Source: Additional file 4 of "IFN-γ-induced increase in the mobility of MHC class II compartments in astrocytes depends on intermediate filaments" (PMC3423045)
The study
The authors use primary astrocyte cultures from newborn wild-type mice and from mice lacking the intermediate filament proteins GFAP and vimentin (GFAP-/-Vim-/-). They ask whether the cytokine IFN-γ and intermediate filaments affect the movement of vesicles involved in MHC class II traffic.

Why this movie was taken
It is one of a set covering both genotypes, with and without IFN-γ, before and after ATP. This one shows GFAP-/-Vim-/- astrocytes treated with IFN-γ (600 U/ml, 48 h); its caption mentions no ATP. Live cells were loaded with Alexa Fluor 546-dextran (16 h, then a 3 h wash), used to label late endosomes/lysosomes; the dextran signal appears white on black. Coloured circles and lines appear to be the tracking software's marks for selected vesicles and their tracks; the meaning of the colours, and of the red square at top left, is not stated. Single panel, confocal, one image every 2 s, tracked for 30 s. No clock or scale bar in the frames.

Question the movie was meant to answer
How do dextran-labeled vesicles behave over 30 s in IFN-γ-treated astrocytes lacking these intermediate filament proteins, and how far does each tracked vesicle travel?

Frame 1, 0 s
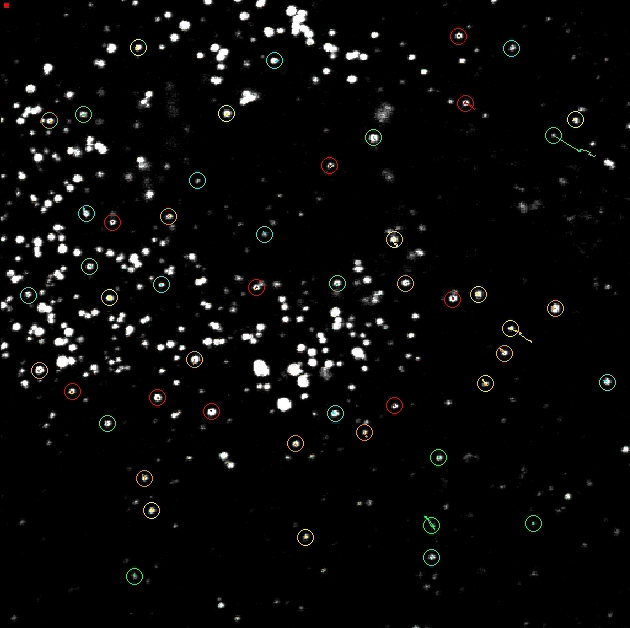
These astrocytes have taken up dextran by endocytosis, and the 16 h load and 3 h wash should have carried most of it into late endosomes and lysosomes. In other cells, kinesin and dynein haul these organelles along microtubules in runs broken by pauses, while actin and tethering limit their movement. IFN-γ induces MHC class II, whose molecules pass through such compartments to meet peptide before reaching the surface. Dextran reports the compartment, not class II itself. Without GFAP and vimentin, astrocytes essentially lack cytoplasmic intermediate filaments, so the movie probes how far vesicles travel on the remaining cytoskeleton.

The endolysosomal pool is large and unevenly spread: vesicles crowd into dense fields, probably around cell centres, and thin out into fainter, scattered puncta in what may be flatter periphery. Cell borders and nuclei are unlabelled, so this assignment is a guess. The largest bright bodies could be big lysosomes or unresolved clusters.

Tracks are already drawn at 0 s, so they probably show each vesicle's whole 30 s path. If so, most selected vesicles will stay nearly in place, while a few, mainly in the sparse region, will make longer, fairly directed runs, as expected of motor transport. The coming frames must confirm this.

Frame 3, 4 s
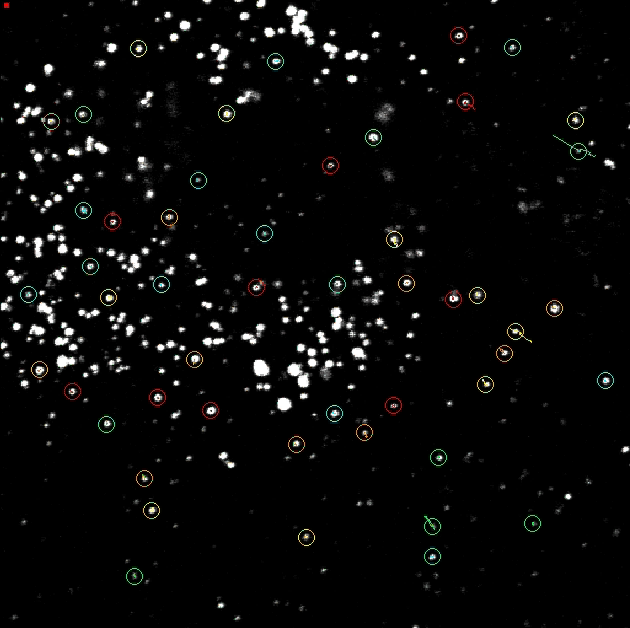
A few lysosomes or late endosomes are moving while most hold position. The long-track vesicle in the sparse region covers about four of its own widths in the first 2 s, in one straight step, then barely advances by 4 s. That stop-start pattern fits a motor-driven run along a microtubule ending in a pause, and it suggests fast transport can occur without GFAP and vimentin. The vesicle disappears from its starting place as one appears at the landing point, so the link is plausible, though the step falls between two images. An uncircled vesicle higher in the sparse region does the same on a smaller scale, jumping about two widths along a roughly parallel line by 2 s and then stopping. Another circled vesicle in this region creeps a short way along its track, slowing in the second interval.

The circled movers follow lines already drawn at 0 s, supporting the full-path reading. The other circled vesicles mostly jiggle in place, as expected if they are tethered, crowded or between runs. One bright cluster in the dense region partly fades by 4 s, probably because some of its members shift out of the confocal plane; dextran release cannot be excluded.

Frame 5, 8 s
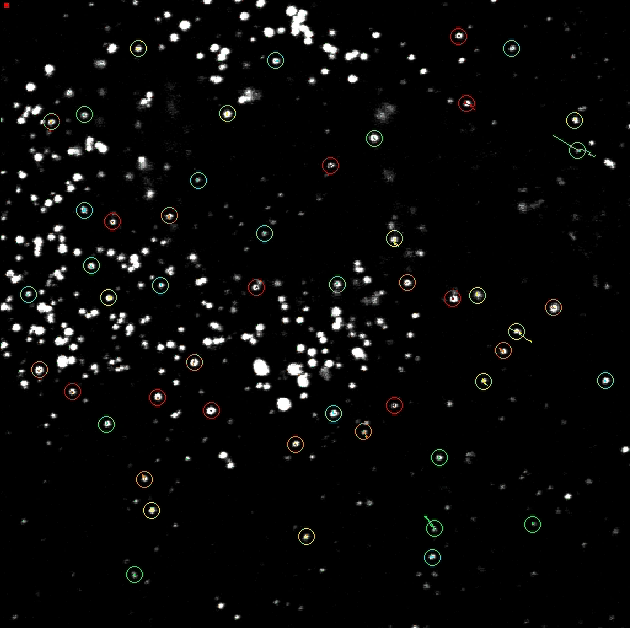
One endolysosome makes a sustained run while most of the others pause. A faint, uncircled vesicle in the sparse region, nearly still until now, sets off after 4 s and covers about three of its own widths by 8 s, in two similar steps and bending as it goes. Movement that carries on across successive images fits processive motors on a curved or switched microtubule better than diffusion, and because it has no circle, the selected vesicles miss part of the traffic.

The long-track vesicle only shuffles back and forth around its 4 s position, so its early fast step has given way to a stall. That would fit lost motor engagement, opposing motors or a tether, which the dextran signal cannot tell apart. The slower creeping vesicle in the sparse region slips slightly back by 6 s and then takes one small step forward by 8 s. A vesicle near it steps back along its short track by 6 s and holds, while one inside the dense field stays put until 6 s and then shifts slightly, so crowding does not fully immobilize its members.

Another circled vesicle shifts about half its width by 6 s, away from the longer part of its drawn track, and then waits; its main run probably lies ahead. Most of the pool stays in place, so longer transport is confined, so far, to a minority.

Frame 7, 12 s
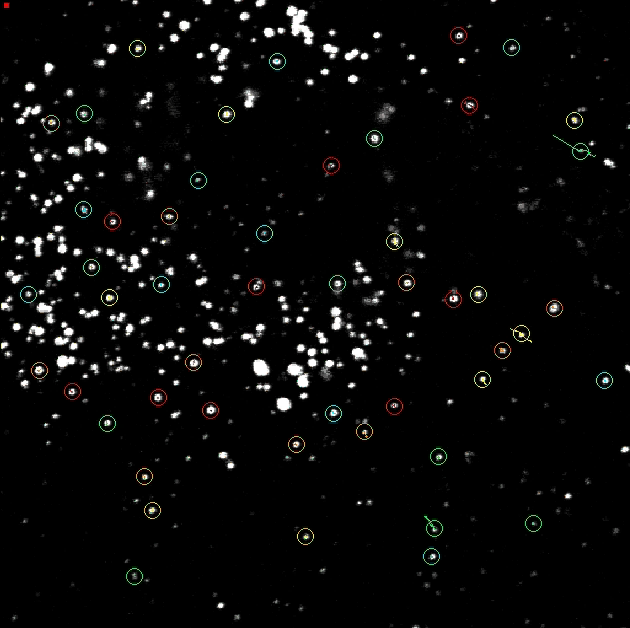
A few endolysosomes end their pauses while the rest of the pool stays put, as expected of organelles that switch between idle and transported states. A vesicle in the sparse region, partway along its drawn track, holds until 10 s and then advances about its own width along that line. So sudden a start fits motors engaging on a microtubule. The long-track vesicle slips slightly back, then edges forward, far short of its first step; its stall may be loosening, but this could still be jiggle within a tether.

Two uncircled vesicles in the sparse region move more. The faint runner carries on, at about half its earlier pace. The one that jumped outward by 2 s now goes back, mostly by 10 s, and by 12 s lies close to where it began; opposing motors taking turns, or recoil on a tether, could bring a vesicle home like this.

A circled vesicle higher in the sparse region creeps in one direction through both intervals, which suits slow or resisted transport better than random motion. Beside the dense field, an uncircled bright body also shifts, mostly after 10 s.

Starts are staggered, suggesting local control of each vesicle. Without the other conditions, this movie cannot assign the mobility to IFN-γ or to filament loss.

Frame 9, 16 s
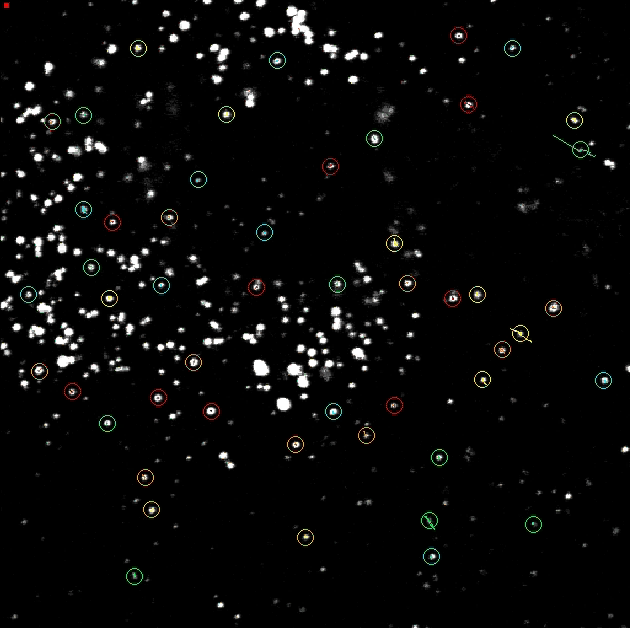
A vesicle in the sparse region that had stayed near the start of its track now makes its run, as the 8 s note expected. It travels about one and a half times its own width, faster from 12 to 14 s than from 14 to 16 s, and keeps to one direction, with more than half of the track now behind it. Sustained direction after a long wait suggests motors engaging on a microtubule rather than diffusion. Its dextran signal is lower than at 12 s but no weaker than at the outset, so nothing here shows it leaving the focal plane.

Just below the dense field, another endolysosome steps a shorter distance along its track. The faint uncircled runner keeps moving slowly forward, while the vesicle that jumped outward and came back now rests. The vesicle that advanced after 10 s has paused again, and the long-track vesicle remains stalled, so its slight forward movement at 12 s was probably jiggle. The creeper higher in the sparse region has also stopped. Movement thus passes from one vesicle to another while most of the pool stays put, which favours brief, independent runs over cytoplasmic flow.

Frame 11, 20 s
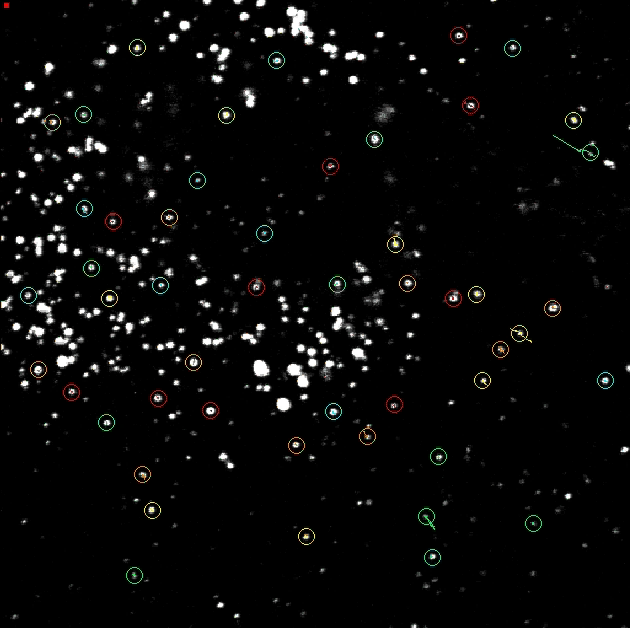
The long-track endolysosome leaves a stall of about 12 s and moves again, in two steps covering roughly one and a half times its own width and in the same general direction as its first run. Resuming that direction suggests that it stayed near the same microtubule, with motors re-engaging or a tether releasing. It also makes a linking error in that first step somewhat less likely, though the vesicle is still faint and now lies close to a brighter neighbour.

The faint uncircled runner, which had slowed, also speeds up, stepping about one and a half widths from 18 to 20 s. It has now kept going forward for about 16 s, longer than any circled vesicle, so not all transport here is broken by long pauses.

The vesicle that began its run after 12 s makes one more short step by 18 s, then slows near the end of its track. The one that advanced after 10 s is still paused. A few other endolysosomes, including the creeper higher in the sparse region, shift by less than their width. The dense pool barely moves, so longer transport without GFAP and vimentin remains confined to a few vesicles, each with its own timing.

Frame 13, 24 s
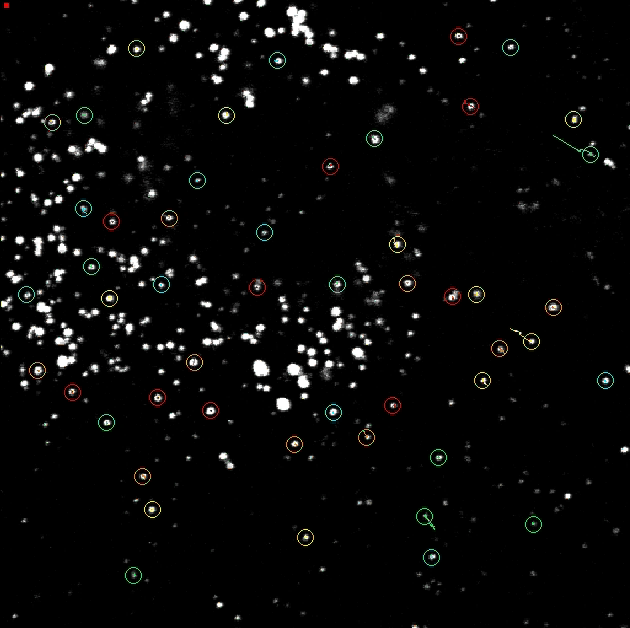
The endolysosome that had paused since its advance after 10 s runs again, covering about twice its own width along its drawn track. It makes almost all of this move by 22 s and has nearly reached the end of the line by 24 s. Two advances in the same direction, separated by a pause of several seconds, suggest that it stayed near one microtubule and re-engaged its motors, or was released from a tether. Diffusion alone would be less likely to repeat the direction.

The faint uncircled runner stops by 22 s and is drawn back about one width by 24 s, so its long advance ends in a small reversal. The long-track vesicle has stalled again, and the one that ran after 12 s merely creeps. Pausing thus remains part of transport even without GFAP and vimentin, so other restraints or intermittent motor activity must be enough to halt these vesicles.

Among faint puncta far below the dense field, an elongated body parts into two by 24 s; this could be lysosome fission or two overlapping vesicles moving apart. One circled vesicle in the upper dense field dims in place, probably by leaving focus. Most of the pool only jiggles.

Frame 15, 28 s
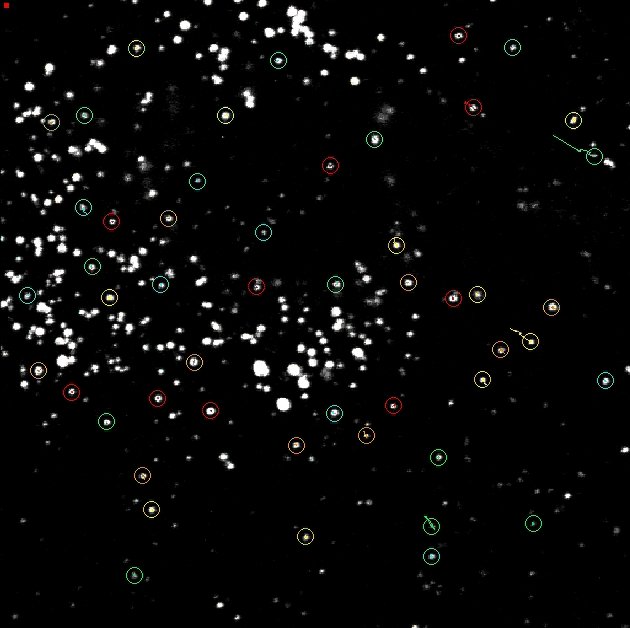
An endolysosome that had run in one direction now appears to turn back: the one that set off after 12 s retraces most of its drawn track, a little by 26 s and then much faster by 28 s. In other cells, adaptors on lysosomes recruit both kinesin and dynein (PMC9452499), so a switch in which motor dominates could produce this; recoil on a tether is an alternative. Its dextran signal is weak by 28 s, so the last position could be a linking error. If real, the reversal means its path length exceeds its net displacement.

The long-track vesicle slips slightly back, then advances about its own width in its earlier direction, its third forward bout. The one that ran by 22 s is paused again, the faint uncircled runner holds where it was drawn back, and the creeper higher in the sparse region continues slowly after its pause earlier in the movie. The vesicle that had dimmed in the upper dense field partly brightens in place, favouring focus drift over dextran loss. Most of the pool still only jiggles.

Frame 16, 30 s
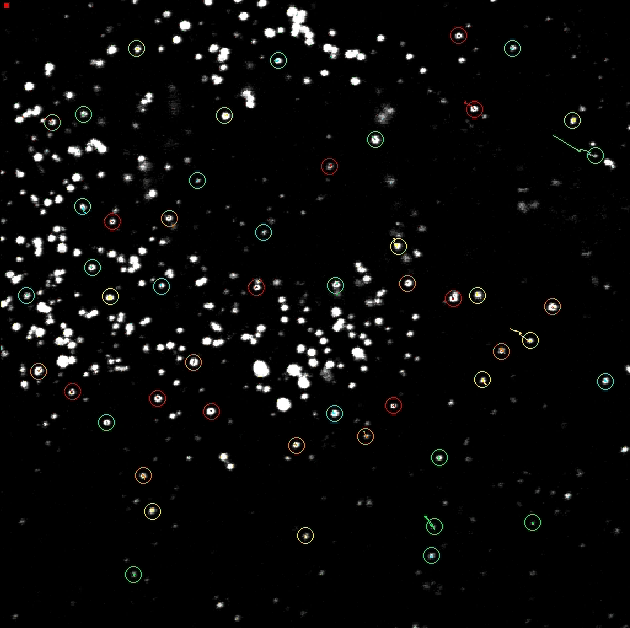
The endolysosome that turned back by 28 s keeps going the same way, though more slowly, and finishes close to where it set off. Three successive steps in that direction since 24 s make a real reversal more likely than a linking error, although its dextran signal is still faint. Its return leaves little net displacement from a longer path, as expected if opposing motors take turns or a tether pulls it back.

The long-track vesicle has stalled again, and the one that ran by 22 s stays paused, as does the faint uncircled runner. The creeper higher in the sparse region edges on, and another beside the dense field shifts slightly.

Over 30 s, the long-track vesicle ended roughly seven of its own widths from its start and the next circled one between three and four, while about 45 of the 50 tracked vesicles stayed within about one. The uncircled runner ended about six widths away, so the selection does not capture every mover. Astrocytes lacking GFAP and vimentin can thus still show directed, stop-start transport, but only in a few vesicles. Whether IFN-γ or filament loss sets that fraction needs the other conditions.

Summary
Endolysosomes, marked by endocytosed dextran, spend most of the 30 s paused or jiggling, and a few make directed runs with independent timing. In other cells, kinesin and dynein drive such runs along microtubules; neither is labelled here. The fastest vesicle, in the sparse region, makes one long step by 2 s, stalls for about 12 s, then resumes in the same general direction between 16 and 20 s and again by 28 s. A second advances after 10 s, pauses, and runs again by 22 s. A third sets off after 12 s, then turns back between 24 and 30 s and ends near its start. A fourth creeps forward in slow bouts. Two uncircled vesicles move too: a faint one advances almost continuously from 4 to 20 s, and another jumps outward by 2 s and is back by 12 s. The crowded pool stays almost in place, probably held by tethers, crowding or inactive motors. Motor-like transport therefore persists in astrocytes lacking GFAP and vimentin, but in few vesicles.

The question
The movie answers this partly. About 45 of the 50 tracked vesicles end within about one vesicle width of where they began. The farthest ends roughly seven widths away, with more than half of that gained by 2 s; the next ends between three and four away, having moved mainly by 12 and 22 s. The reversing vesicle travels about two and a half widths between 12 and 24 s, yet has little net displacement at 30 s, so path length and displacement must be kept apart. In the companion movies without ATP, about a third of the tracked vesicles in IFN-γ-treated wild-type astrocytes end more than one width away, against about a tenth here and in both untreated genotypes. That fits a gain in mobility with IFN-γ that needs these filament proteins, and earlier work found reduced vesicle displacement in astrocytes without intermediate filaments (PMC7408014). It is one movie per condition, with unexplained vesicle selection and an assumed equal scale, so it is a hint, not proof. Without a scale bar, distances in micrometres cannot be read.

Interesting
1. The movers in the sparse region largely share one axis. The three longest net runs among circled vesicles point roughly away from the dense field, and the uncircled out-and-back vesicle uses a similar line, while immobile neighbours argue against whole-cell drift. This could reflect aligned microtubules with outward, kinesin-driven transport. Confidence is low to moderate, because few vesicles move and cell borders are unseen. Labelling microtubules and their plus ends, plus the cell outline, would test it.

2. Two vesicles retrace their path: the circled one (24 to 30 s) and the uncircled one (out by 2 s, back by 12 s). Opposing motors on one microtubule, or tether recoil, could explain this. Confidence is moderate that vesicles return and low for the cause. Faster imaging with tubulin labelled, and acute dynein or kinesin inhibition, would separate these explanations.

3. The longest runs come from faint vesicles, including an unselected one, while large bright bodies stay put. Small or lightly loaded endolysosomes may be freer, or location may matter more than size. Confidence is low, because faint vesicles are located less precisely and bright clusters are hard to track. Tracking unselected vesicles in three dimensions, with LAMP1 and pH reporters, would test it.

